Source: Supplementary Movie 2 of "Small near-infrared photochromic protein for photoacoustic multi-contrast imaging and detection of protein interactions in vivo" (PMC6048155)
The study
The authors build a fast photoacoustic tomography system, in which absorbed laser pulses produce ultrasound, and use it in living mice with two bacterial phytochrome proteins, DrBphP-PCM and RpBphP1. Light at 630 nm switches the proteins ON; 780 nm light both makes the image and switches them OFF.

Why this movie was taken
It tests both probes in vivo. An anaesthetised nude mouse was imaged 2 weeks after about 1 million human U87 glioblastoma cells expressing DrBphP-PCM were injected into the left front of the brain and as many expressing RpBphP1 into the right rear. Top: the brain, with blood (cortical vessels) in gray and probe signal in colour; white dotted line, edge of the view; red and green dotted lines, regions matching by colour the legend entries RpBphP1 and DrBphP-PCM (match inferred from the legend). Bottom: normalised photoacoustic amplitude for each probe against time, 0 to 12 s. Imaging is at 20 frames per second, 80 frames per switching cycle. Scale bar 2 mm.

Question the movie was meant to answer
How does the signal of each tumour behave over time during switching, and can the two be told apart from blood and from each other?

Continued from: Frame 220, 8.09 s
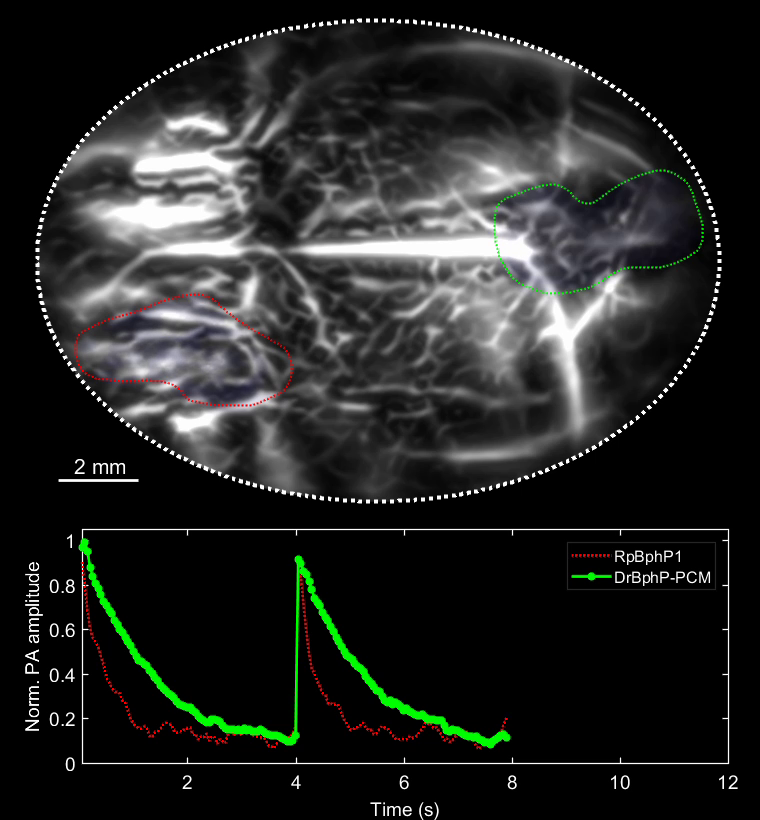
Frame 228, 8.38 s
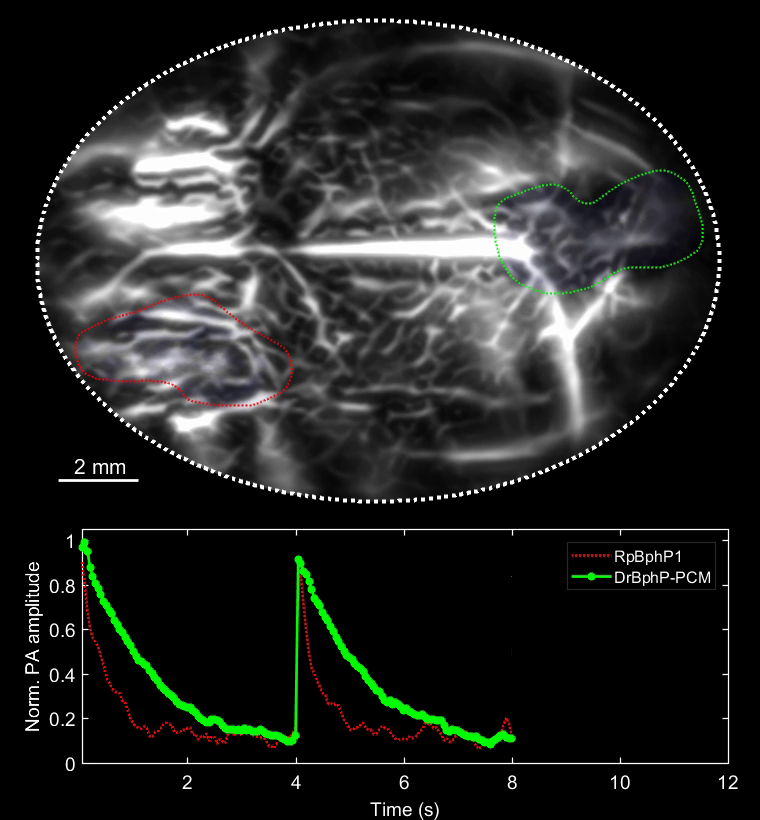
Both phytochromes sit at the end of their second OFF phase, and neither graft has yet switched back ON. On the plot's clock, now about 8.0 s, DrBphP-PCM holds near 0.11, matching the 0.12 at which it closed the first cycle. Both grafts keep only their even haze, so the 780 nm pulses again brought the Pfr pool down to nearly the same low level.

RpBphP1's rise to 0.20 has reversed: it peaks at about 7.9 s and drops to about 0.15 or below by the boundary. Recovery driven by 630 nm light should keep climbing and should lift DrBphP-PCM too, which stays flat. The bump is more likely noise, or perhaps slight breathing movement of vessels through the graft region, than Pfr re-forming.

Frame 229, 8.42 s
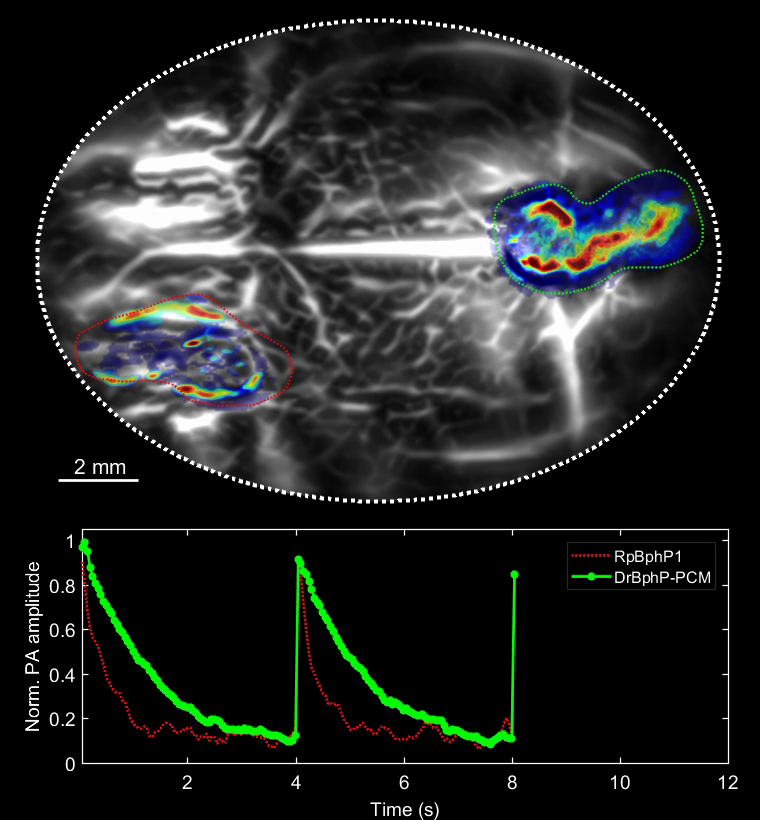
Both phytochromes have been switched back ON a second time, with 630 nm light between imaging cycles presumably converting Pr to Pfr. In one imaging step DrBphP-PCM jumps from about 0.11 to 0.85, and its arc, spot and elongated band return in place. The RpBphP1 graft regains its bright edges, although its new plot point is not yet visible. Both grafts therefore still hold a reusable protein pool.

The recovery is not quite complete: DrBphP-PCM has started successive cycles at about 0.97, 0.92 and 0.85. Equal 630 nm doses acting on the same OFF level should restore the same Pfr level, so incomplete ON switching alone does not readily explain a second drop. Modest bleaching, weaker 630 nm delivery or noise in single points could, and three starts cannot separate them. In the companion tube movie, DrBphP-PCM restarts show no steady decline over seven cycles, which makes bleaching the less likely cause.

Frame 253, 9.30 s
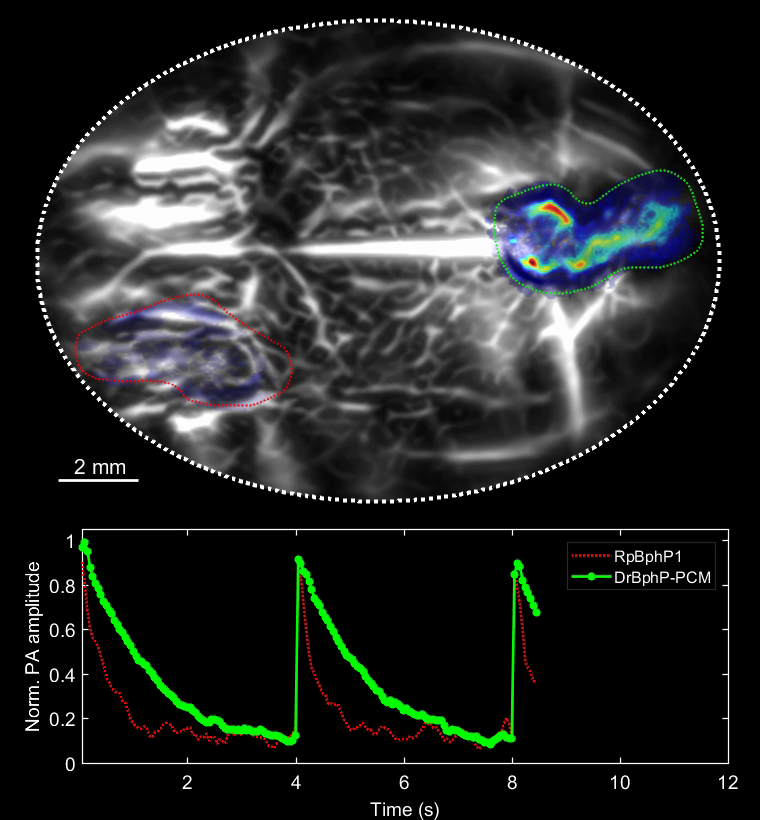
Both phytochromes are switching OFF for a third time, and the difference in speed between the probes holds. On the plot's clock, now about 0.45 s into the cycle, DrBphP-PCM falls from a peak of about 0.90 to 0.68, a loss of roughly a quarter, and RpBphP1 from just over 0.8 to about 0.36, losing more than half. The RpBphP1 graft loses its bright edges to haze while the DrBphP-PCM graft keeps its arc and spot as its band dims, so 780 nm light still drains RpBphP1's Pfr faster.

DrBphP-PCM rose from 0.85 to 0.90 before falling. OFF-switching light should not add Pfr, so the first point was probably low by noise or pulse-energy variation. Peaks of about 0.99, 0.92 and 0.90 make my earlier case for a second clear drop in recovery weak, though slight bleaching remains possible.

RpBphP1 falls most steeply at first, then bends near 0.43, as in the second cycle and at a similar time to the bend near 0.57 in the first. This timing in all three cycles favours a real change of rate. The tube trace of the same probe falls without such a bend, so unequal light within the living graft is a likelier cause than two kinds of molecule.

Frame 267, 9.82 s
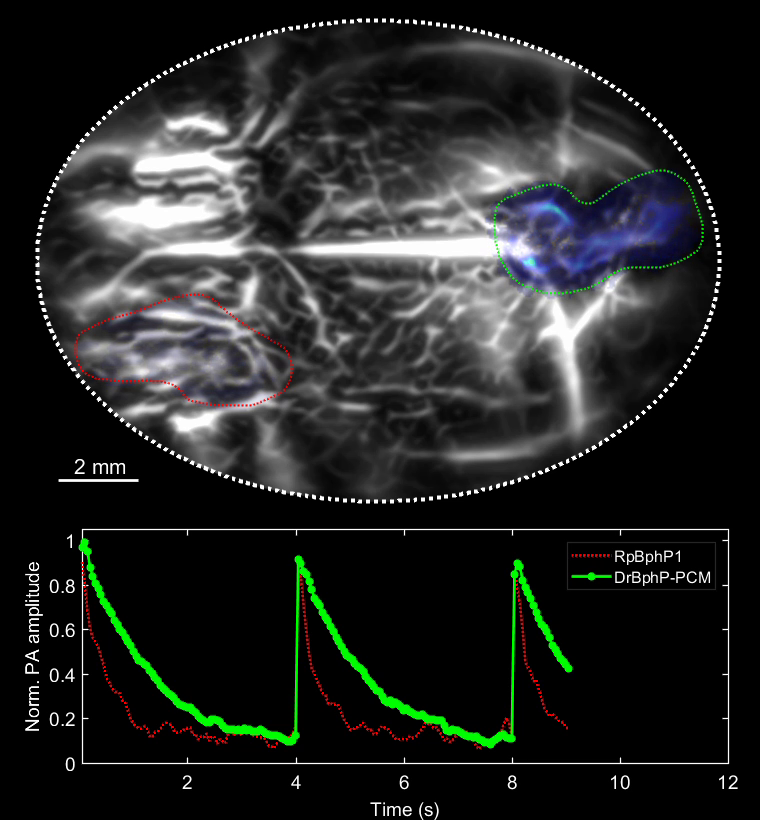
Both phytochromes continue switching OFF in the third cycle, with RpBphP1 approaching its floor while DrBphP-PCM still holds about half its starting signal. On the plot's clock, now about 1.05 s into the cycle, DrBphP-PCM falls steadily from 0.68 to 0.43, nearly half its 0.90 peak, and RpBphP1 from 0.36 to 0.16. DrBphP-PCM again halves in about 1 s, so its lower start has not altered its conversion rate. That fits a slightly smaller Pfr pool, if the lower peak is real, rather than changed photochemistry.

RpBphP1 pauses near 0.22, as it did near 0.3 and 0.27 at similar times in earlier cycles. This recurrence makes pure noise less certain, but the shifting level still gives no clear second population.

In the DrBphP-PCM graft, the band sinks toward background while the arc and spot persist weakly. The spot slightly outlasts the arc, having begun at least as strong, so locally slower conversion is not required. The RpBphP1 graft is nearly down to residual haze.

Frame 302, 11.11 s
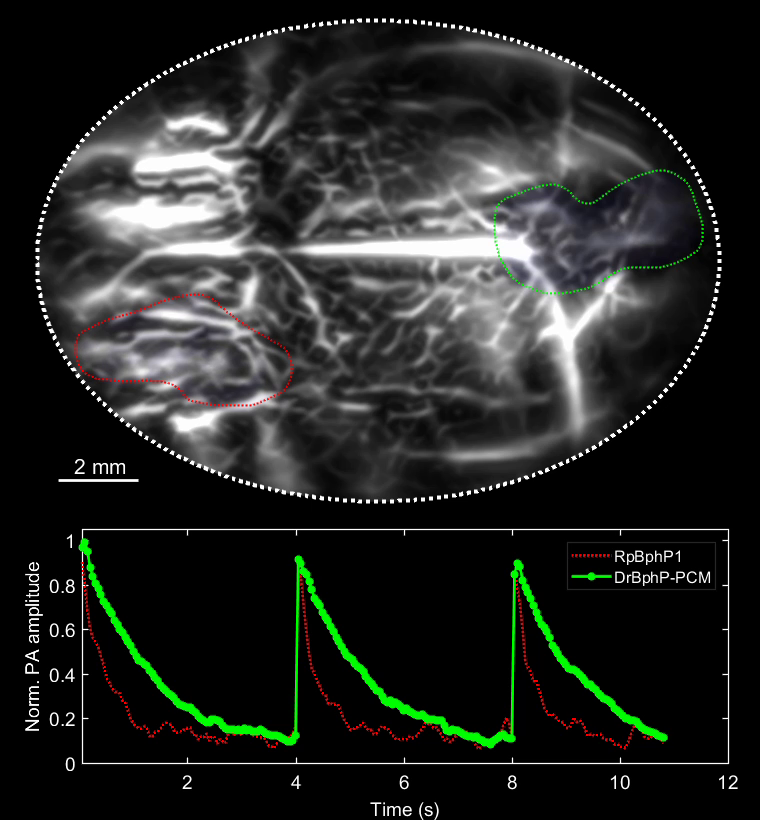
DrBphP-PCM has now nearly finished its third OFF phase, while RpBphP1 has little convertible Pfr left to lose. On the plot's clock, now about 10.8 s and 2.8 s into the cycle, DrBphP-PCM falls from 0.43 to about 0.12. It halves in roughly 1 s once more, slows only slightly near 0.19 and shows no long plateau near 0.15 or 0.20. The earlier pauses therefore look more like noise than a slow-converting group of cells, and three cycles now give nearly the same decay from the same protein pool.

The DrBphP-PCM graft loses its arc and spot, then its band, down to a faint haze through which the sinus confluence shows clearly. The RpBphP1 graft barely changes.

RpBphP1 wavers between about 0.07 and 0.20 without a sustained trend. One brief rise, from 0.07 to about 0.17, comes mid-cycle, far from any expected 630 nm exposure. It matches the earlier upturns near cycle boundaries in size, which further favours noise or slight tissue movement over Pfr re-forming.

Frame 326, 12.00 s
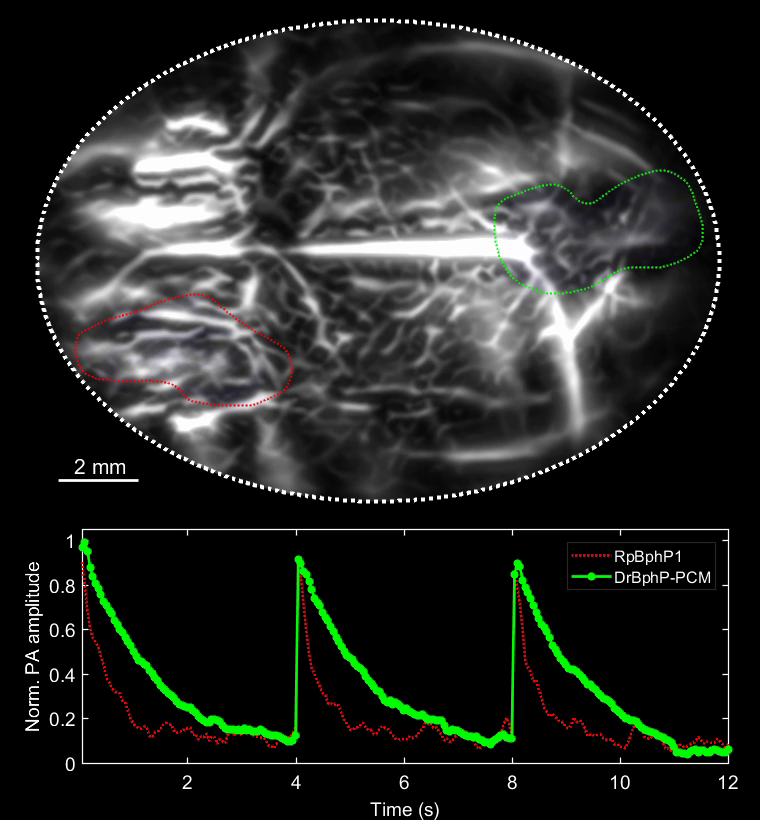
Both phytochromes finish their third OFF phase, leaving little convertible Pfr in either graft. DrBphP-PCM drops from about 0.12 to 0.05 by 11.1 s on the plot's clock, then stays flat to 12 s, while its graft loses about half of its remaining haze. RpBphP1 wavers between roughly 0.06 and 0.12, slightly above it.

DrBphP-PCM's last drop halves the signal in about 0.3 s instead of 1 s, so a baseline shift or noise probably adds to photoconversion. Its earlier floor near 0.10 was therefore not a fixed offset, as I had suggested; any constant background must be about 0.05 or less. The swing from peak to floor is similar across cycles (about 0.89, 0.83 and 0.85), so baseline drift could explain part of the declining peaks, further weakening the case for bleaching.

Over three cycles, DrBphP-PCM repeatedly switches off more slowly than RpBphP1, separating the probes by decay rate. The unchanging vessels still cannot independently prove that blood signal is steady; the companion tube movie, where haemoglobin shows no switching decay, supplies that control.

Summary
Two glioblastoma grafts in a living mouse brain carry bacterial phytochromes, which need biliverdin, presumably from the host. In the Pfr (ON) form they absorb 780 nm light strongly and launch ultrasound, and the same light converts them to weakly absorbing Pr (OFF). The protocol's 630 nm light reverses this.

On the plot's clock, both probes begin near fully ON. RpBphP1 halves in about 0.25–0.4 s and nears its floor by about 1.1 s. DrBphP-PCM halves in about 1 s and takes around 3 s to approach its own. Both switch back ON near 4 and 8 s, and DrBphP-PCM jumps within one imaging step from about 0.12 to 0.92 and from 0.11 to 0.85. Signal returns to the same places in each graft, so the loss is mainly reversible photoconversion rather than bleaching or protein turnover. The decays repeat closely. DrBphP-PCM peaks at about 0.99, 0.92 and 0.90, and its last floor falls to 0.05, so baseline drift or slight bleaching remains possible; the companion tubes show no steady decline over seven cycles, which argues against bleaching.

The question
The movie largely answers it for the two probes. It clearly separates them by decay rate: RpBphP1 falls faster in all three cycles, best seen at 0.78–1.33, 4.98–5.54 and 9.30–9.82 s. Late amplitudes (3.73, 8.38 and 12.00 s) do not separate them. The companion movie of labelled tubes gives the same order, with half-times above the floor of about 0.2 s for RpBphP1 and 0.8 s for DrBphP-PCM, so light delivery is unlikely to be the main cause of the gap.

Separation from blood is shown only in part here. Both grafts switch OFF and back ON (4.21 and 8.42 s) against unchanging vessels, but these may be a static background and no blood trace is plotted. In the tubes, haemoglobin shows no switching decay. Graft identity is supported by the legend and by the faster fading of the graft outlined as RpBphP1. The sinus anatomy nevertheless puts that graft at the front and DrBphP-PCM at the rear, the reverse of the stated injection sites.

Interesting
1. The RpBphP1 graft is brightest along its edges (0.00 and 8.42 s). Living, expressing cells may concentrate in a rim around a poorly perfused or low-expressing core. Confidence is low, because reconstruction can exaggerate edges, one bright edge runs beside a large vessel, and the display hides weaker signal. Histology for the protein, hypoxia and cell death would test this.

2. The DrBphP-PCM graft, a two-lobed region about 5 mm long, overlies the midline sinus confluence. Tumour cells could have spread along the meninges or the injection track. I am fairly sure of the overlap but unsure of the cause, since a projected view hides depth. Depth-resolved imaging, MRI and human-cell staining with vessel markers would show where the cells lie.

3. RpBphP1 does not decay at one rate. It bends about 0.2 s after each restart (near 0.57, 0.43 and 0.43) and shows a slight shoulder at 0.6–0.75 s (near 0.32, 0.27 and 0.22). Because the tube trace falls smoothly, cells receiving different light in the tissue are a likelier cause than molecules that switch at different rates. Confidence is moderate for the bend and low for the shoulder, where noise is comparable. Fitting each pixel over many cycles at several laser energies, alongside purified protein, would separate these explanations.

